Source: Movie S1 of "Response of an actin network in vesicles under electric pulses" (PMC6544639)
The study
The authors make giant unilamellar vesicles (GUVs, cell-sized spheres bounded by one lipid bilayer), with or without a layer of actin filaments under the membrane. They apply short direct-current electric pulses between two electrodes 1 mm apart and compare how the two kinds of vesicle respond.

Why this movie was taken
It is the control without actin. A single empty GUV (95 mol% DOPC lipid, 5 mol% calcium ionophore) receives one 500 µs pulse of 220 V/mm. It is filmed in bright field with a high-speed camera (10,000–15,000 frames per second, 40x oil objective); there is no fluorescent marker. The vesicle was prepared with sucrose inside and sits in glucose solution with MgCl2, which gives the optical contrast between inside and outside. Single panel. A title card is overlaid at the start; it says the movie is slowed down 500 times. The stated real duration is 19.62 ms. No clock is visible in the supplied frames. Scale bar 5 µm.

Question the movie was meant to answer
How do the shape, outline and contrast of an empty vesicle behave during and after the pulse, and on what timescale?

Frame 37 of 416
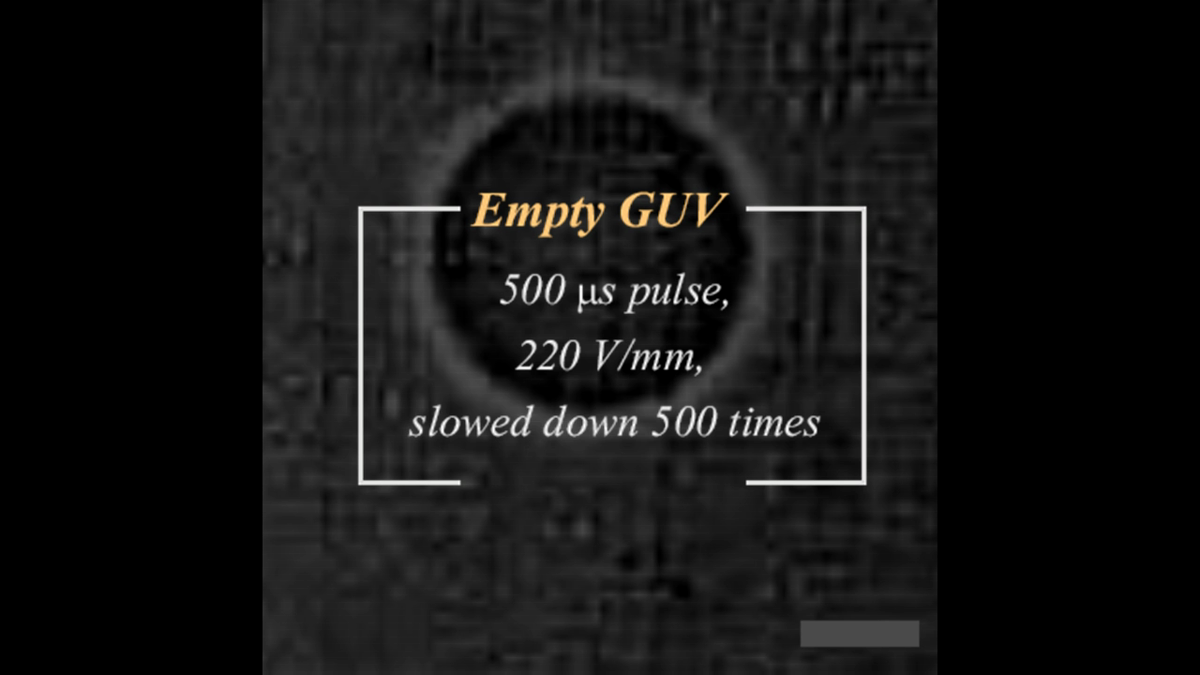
The system is a single lipid bilayer closed into a cell-sized sphere, with sucrose solution inside and glucose with MgCl2 outside. Because this control vesicle lacks an actin shell, only the fluid membrane, mostly DOPC, resists deformation. Such a bilayer bends easily but stretches only a few percent before it ruptures, and it acts as a thin insulator between two conducting solutions. A DC field therefore drives ions against both faces and charges the membrane most strongly at the poles facing the electrodes. For this vesicle, about 13–14 µm across by the scale bar, 220 V/mm could in principle induce roughly 2 V at the poles. Bilayers in other work usually porate near 1 V, so the pulse probably tests both how far the membrane deforms and whether it opens pores that leak sugar.

For now the vesicle appears to be at rest: its outline is closed and nearly circular, with no flattening, elongation or gap, as expected of a membrane under even tension. The sharp contrast between its dark interior and the surrounding halo fits a sucrose–glucose difference still held by an intact bilayer, although the title card dims the image, so this brightness is a poor baseline for judging later leakage.

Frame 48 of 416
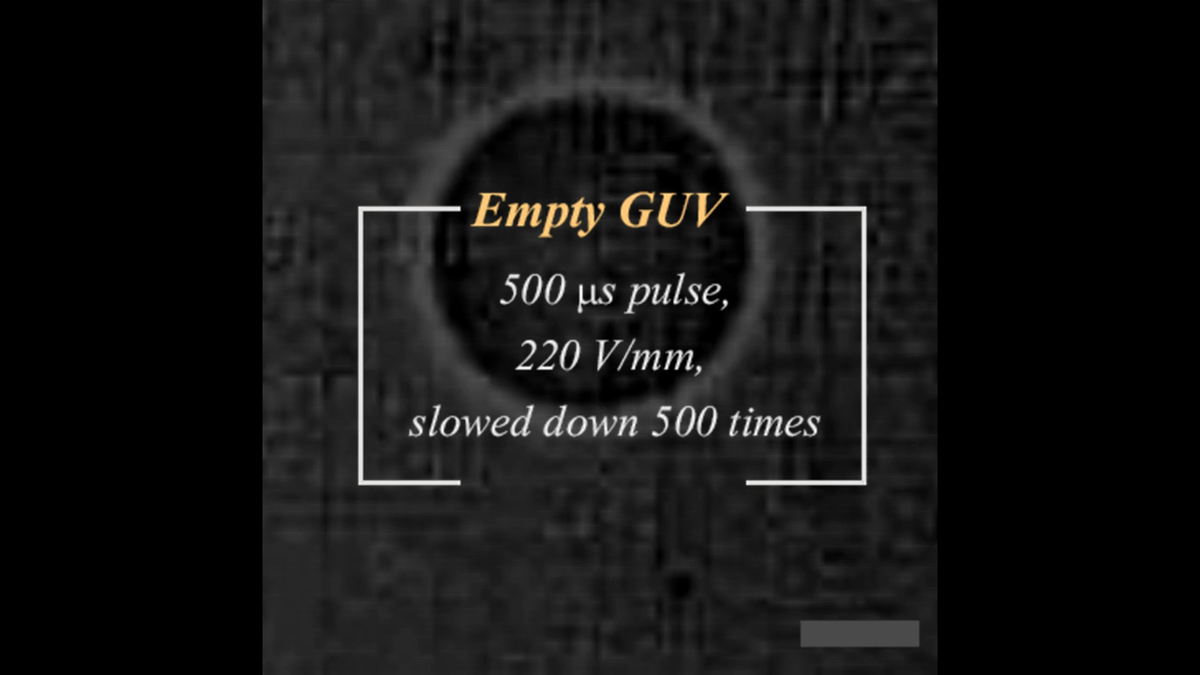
The vesicle still behaves as a membrane at rest. Its outline stays closed and circular to within the flicker of the image, with no drift toward an ellipse, no squared-off shoulders and no break in the rim, so there is no sign yet that the field is acting on it. If the stated duration is spread evenly over the movie, this interval lasts roughly half a millisecond, about one pulse length. In other work, fluid vesicles in strong DC pulses deform visibly within a few hundred microseconds, so the pulse has probably not begun, although the title card hides part of the interior.

The stillness also serves as a baseline: thermal undulations large enough to see are absent, which suggests that the bilayer has little slack area, though image noise could hide small ones. The dark interior and surrounding halo persist, giving no sign of sugar leaking across the membrane.

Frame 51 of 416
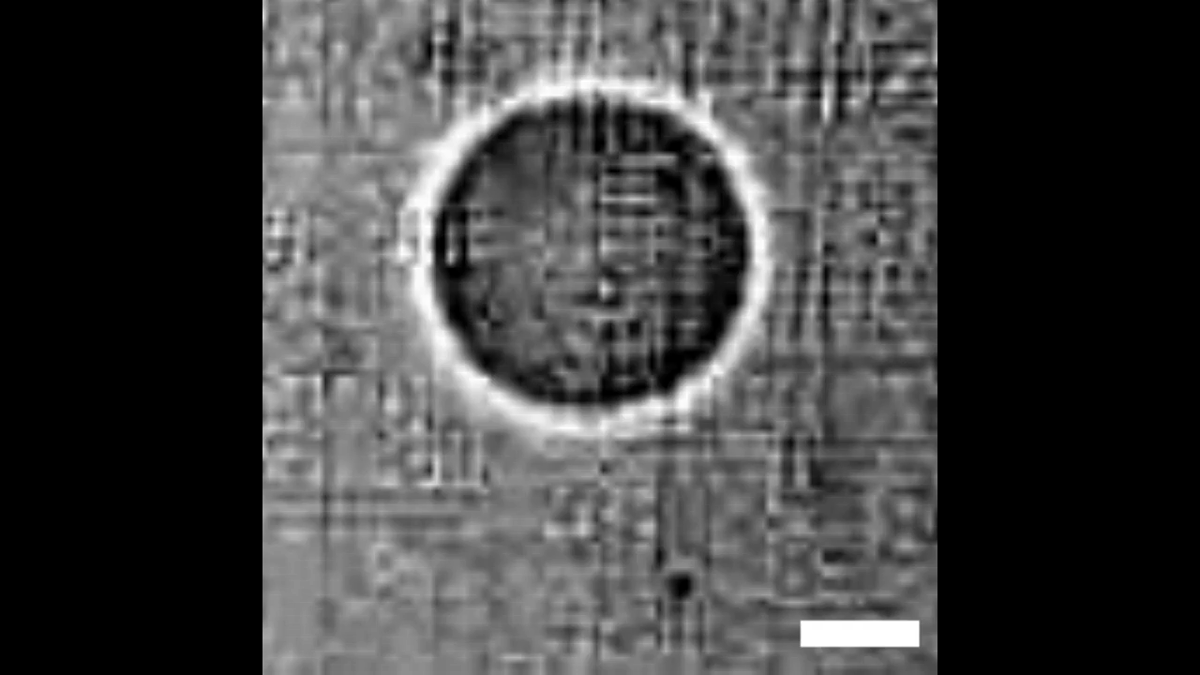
The vesicle is still at rest, and its bilayer forms a closed, near-circular shell about 13.4 µm across. The sudden brightening is the title card being removed, not sugar leaking or the membrane responding to the field.

With the dimming gone, the resting optical state is clear: a continuous bright halo surrounds a dark band just inside the membrane, and the centre is mid-grey, so the interior is less uniformly dark than earlier notes implied. That contrast fits sucrose retained behind an intact bilayer, since sucrose solution refracts light more than the glucose outside. This is the baseline for judging leakage: if pores let the sugars mix, halo and dark band should fade.

The noise pattern is the same on either side of the card's removal, so this step shows one exposure held and adds no elapsed time. The earlier title-card images do differ from one another in their noise, while the vesicle's radius stays constant to well under 1%. The resting shape was therefore truly steady over about 0.4 ms, as expected of a bilayer under some tension.

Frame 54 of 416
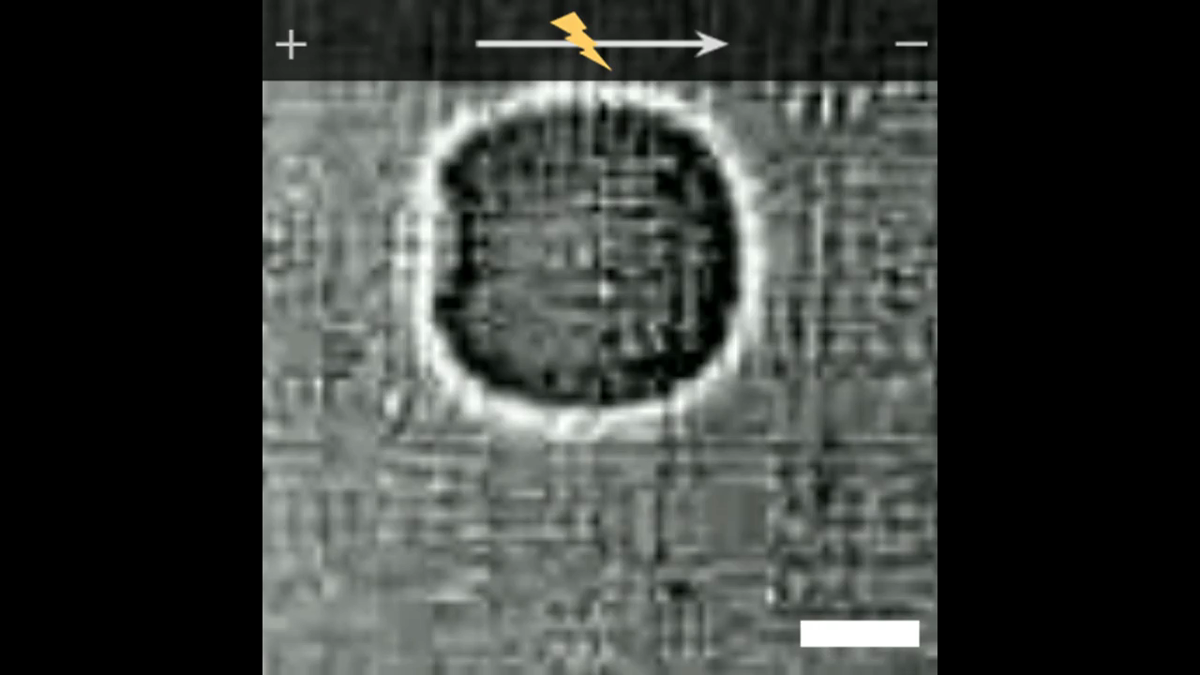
The pulse has now reached the vesicle, and the membrane yields almost at once: the sphere becomes a rounded square, with its anode-facing side flattened most. There the dark inner band is displaced inward behind a straightened rim, while the cathode-facing wall moves in by about 0.4 µm, so the vesicle is about 4% shorter along the field. The arrow marking the pulse appears together with this deformation. The resting exposure before it was shown for twice its normal time, so the delay between onset and deformation cannot be read, but it is probably no more than about 0.2 ms.

Electric stress is probably pressing on the charged bilayer at its poles. In other work, as little as 0.1 mM salt outside sugar-filled vesicles makes a pulse flatten them along the field instead of stretching them (PMC8188222), and this vesicle sits in MgCl2. Without an actin shell, little resists the sharp shoulders.

A simple insulating shell would be charged equally at both poles. The stronger anode-side response therefore suggests that something depends on polarity, perhaps ion flow or early poration. The halo remains closed, so no large pore is resolved, though smaller ones could exist.

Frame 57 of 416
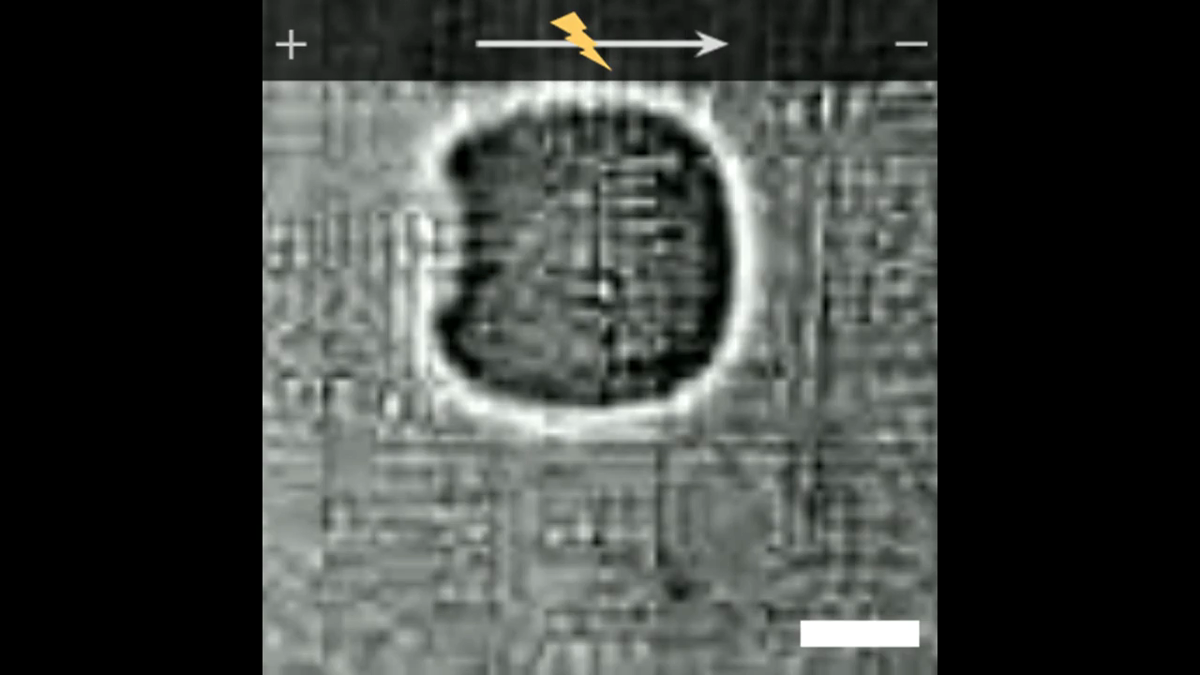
The bilayer keeps yielding, and its anode-facing side goes from flat to caved in. The dark inner band there is pushed further inward between two shoulders, while the cathode-facing wall straightens and moves in by another 0.2–0.3 µm, so the vesicle shortens further along the field. This change takes a single exposure step, about 0.1 ms of real time. Electric stress is thus probably still acting, since a relaxing membrane should round up again.

The halo along the dent is now patchy and blurred, although it stays sharp elsewhere. The membrane there may be sharply tilted or wrinkled, or it may be porating and letting sucrose and glucose mix; the images cannot separate these. Interior contrast has not clearly fallen overall, so large-scale leakage is not shown.

Both poles should charge about equally, so the growing difference between them needs another cause. Uneven entry of ions such as Mg²⁺ through pores is one possible, untested explanation.

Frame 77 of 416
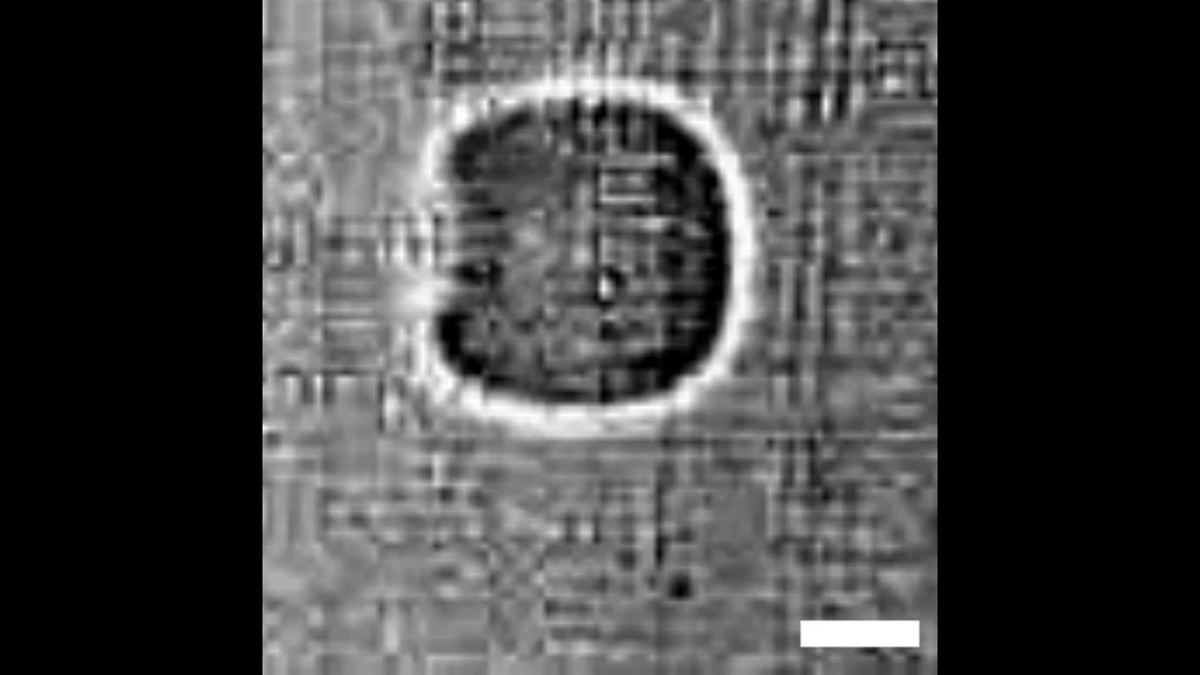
The anode-facing dent first reaches its deepest point and then begins to fill. In the next exposure, the one shown during the annotated pause, the inner dark band is driven furthest inward and the halo over the dent is almost lost in a diffuse bright zone. Then the arrow disappears, and the dent is already shallower. The cathode-facing wall has stopped moving, about 0.75 µm inside its resting place, with only slightly softer shoulders. Recovery therefore starts at the pole that deformed most.

Falling electric stress would let membrane tension pull the bilayer back. Yet only about 0.3 ms of evenly spaced images separate this shape from the first deformed one, less than the stated 500 µs. Either images are missing, or the dent began to fill while the field was still on, as it could if pores discharged the membrane.

The halo over the dent is still not a sharp rim, and a diffuse bright patch extends outward beside one shoulder. Local poration with sucrose escaping is a likely explanation, since micrometre-wide pores occur in pulsed PC vesicles (PMC8188222), but a wrinkled or tilted membrane could look similar. The rest of the interior stays dark, so any leak is still local.

The printed a/b = 1.06 would imply elongation along the field, yet the drawn b arrow is about 6% longer, which supports the shortening I described.

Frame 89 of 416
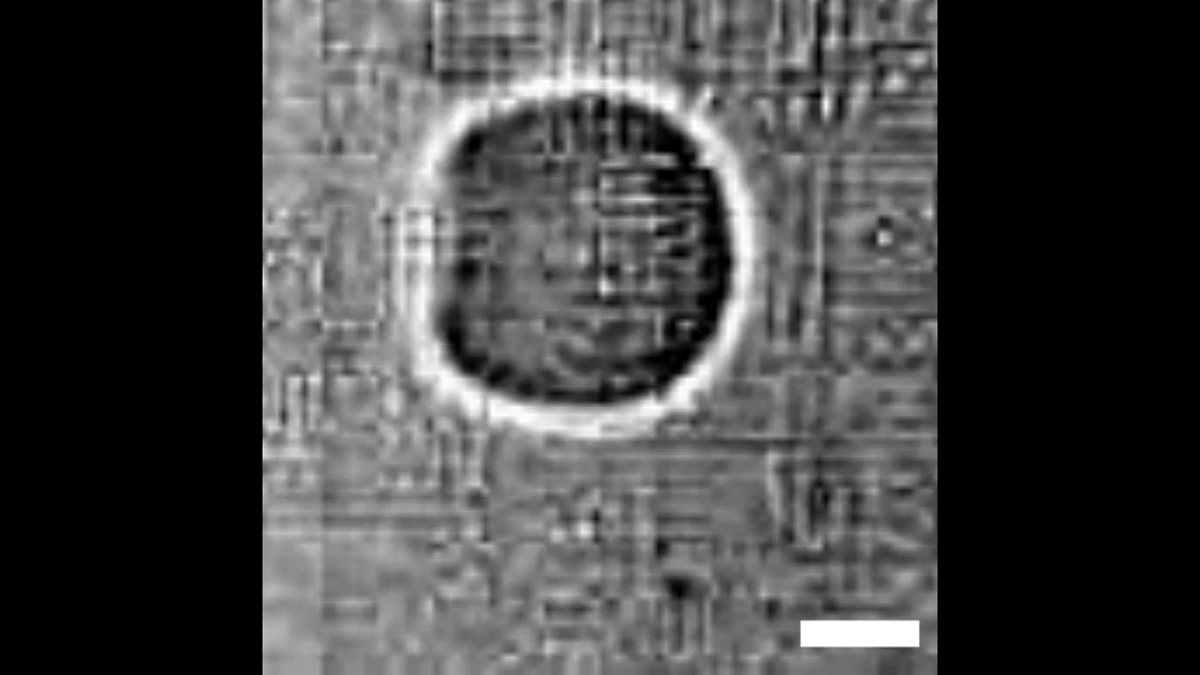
The bilayer is now rounding up on its anode-facing side too, with tension in the fluid membrane and restored pressure balance probably pulling the dent out once the field is off. The indented wall moves outward to a nearly straight or slightly convex line, and its halo goes from broken to almost continuous, though still weaker and patchier than elsewhere. Recovery is gradual and uneven over roughly 0.6–0.8 ms, longer than the pulse, and the shoulders remain faintly visible. The cathode-facing side, already smooth, changes little.

The dark inner band at the anode side is still pale. Residual membrane tilt, remaining pores or local sugar mixing could all cause this. The rest of the interior keeps its contrast, so the vesicle has not visibly lost most of its sucrose.

The bright patch I linked to escaping sucrose faded within about 0.1–0.2 ms, probably too fast for a micrometre-scale plume to disperse by diffusion, so a fold or image noise now seems likelier.

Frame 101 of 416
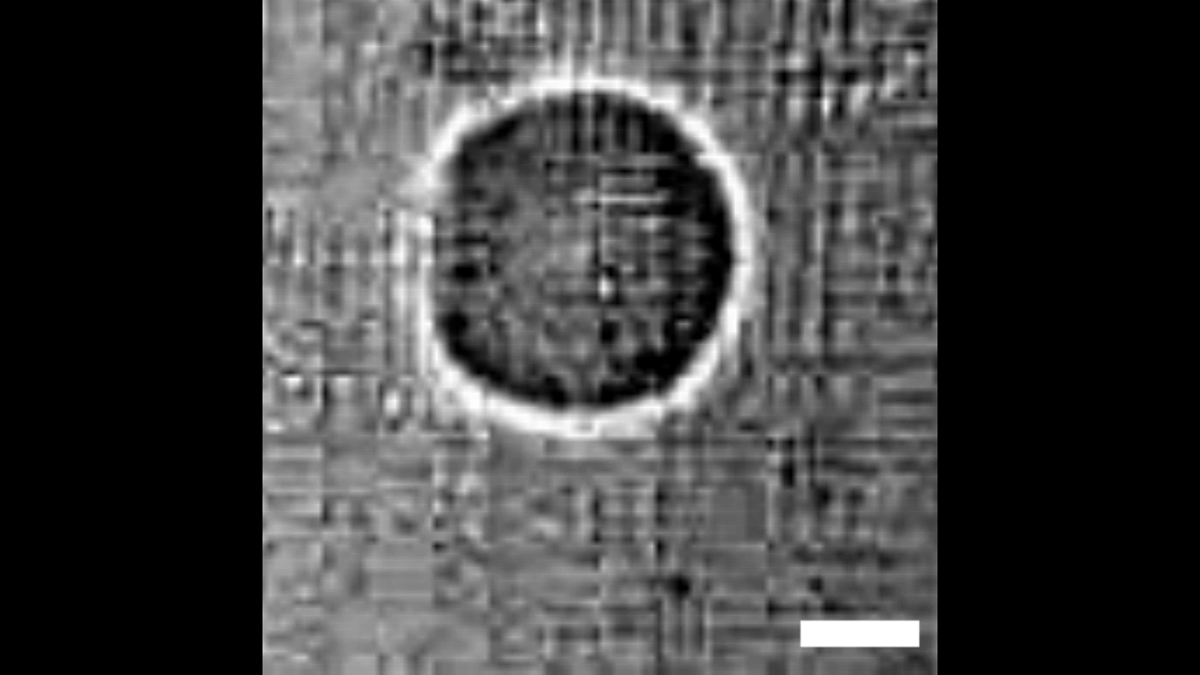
The vesicle is in the slower tail of its shape recovery. With the field off, membrane tension is probably still pulling the fluid bilayer toward a sphere, against the drag of the sugar solutions it has to move. Over about 0.65 ms the remaining corners soften and the body widens across the field. The cathode-facing wall hardly moves, still about 0.7 µm inside its resting place, so the vesicle remains about 5% shorter along the field.

The dent itself has gone, yet the anode-facing halo is growing weaker. It loses several percent of its brightness over this interval while the cathode-facing halo stays constant, and in the latest images it looks interrupted just at the pole. Compression adds flicker here, but a one-sided, progressive loss is more than flicker. In PMC8188222, a break in the halo of a sucrose-filled vesicle is how micrometre-wide pores are recognised, so an opening pore is a real possibility; a folded or tilted membrane remains another.

The dark band behind this wall is partly restored, and the rest of the interior keeps its contrast. The dent therefore probably explains much of its earlier paling, with no sign of bulk sucrose loss.

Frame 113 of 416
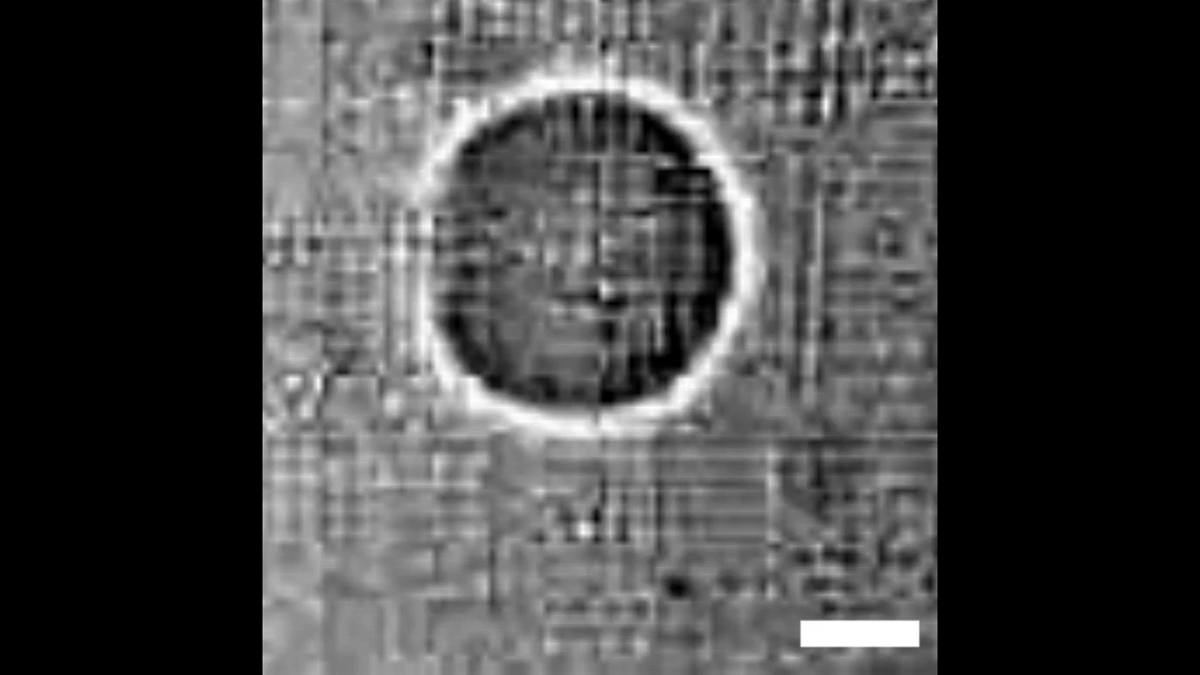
The vesicle's shape recovery has nearly stalled while its anode pole is changing. Its membrane hardly moves over about 0.65 ms: the anode-facing wall stays almost straight and the body remains roughly 5% shorter along the field. With the field off, the remaining tension is probably too weak to round the fluid bilayer quickly.

At the anode pole the stretch of weak halo widens, from about 1.5 µm to about 3 µm, while the halo everywhere else keeps its brightness. A diffuse bright patch also lies outside it, near the lower shoulder, through most of the interval. The patch changes texture with compression, but the widening of the gap is steady. A pore that grows as tension pulls on its edge, with sucrose solution leaving through it, would produce both; a tilted or folded membrane could also blur the rim.

The dark band behind the gap stays thin and pale, although the cathode-facing band is strong. Sucrose would diffuse only about 1 µm in this time, so any loss should still be local.

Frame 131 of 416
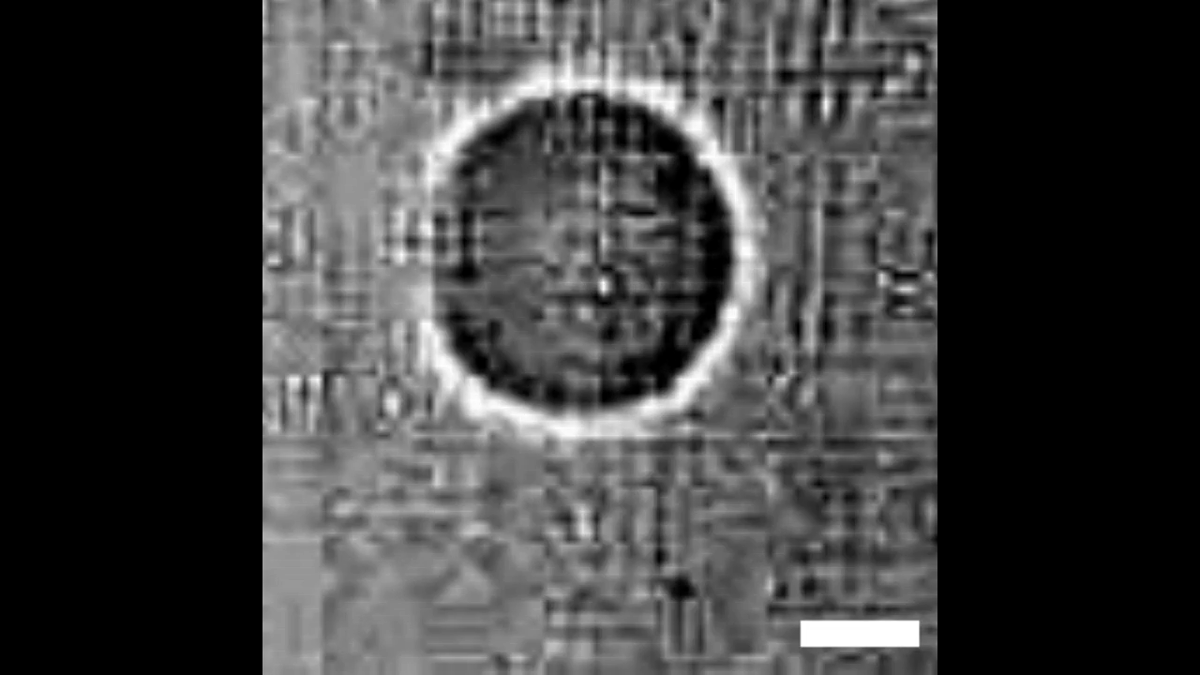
The vesicle remains stalled in shape while the break at its anode pole keeps widening. Over about 1 ms the bilayer barely moves: the body is still about 6% shorter along the field, the anode-facing wall is nearly straight, and only the shoulders soften a little. In other work, a taut GUV rounds up within a fraction of a millisecond, so this lag probably means the membrane has lost tension. A pore that let out fluid could cause that.

The anode-facing halo flickers from image to image, but its average keeps falling, and the weak stretch grows from about 3 to about 4 µm along the rim. The rim elsewhere stays sharp, so this is a lasting local change and not image noise. A faint brightness also spreads outside the pole. A micrometre-wide pore with sucrose solution leaving would fit both signs, although defocused, tilted membrane could also give them.

The dark band stays strong toward the cathode and patchy toward the anode, so most sucrose is probably still inside.

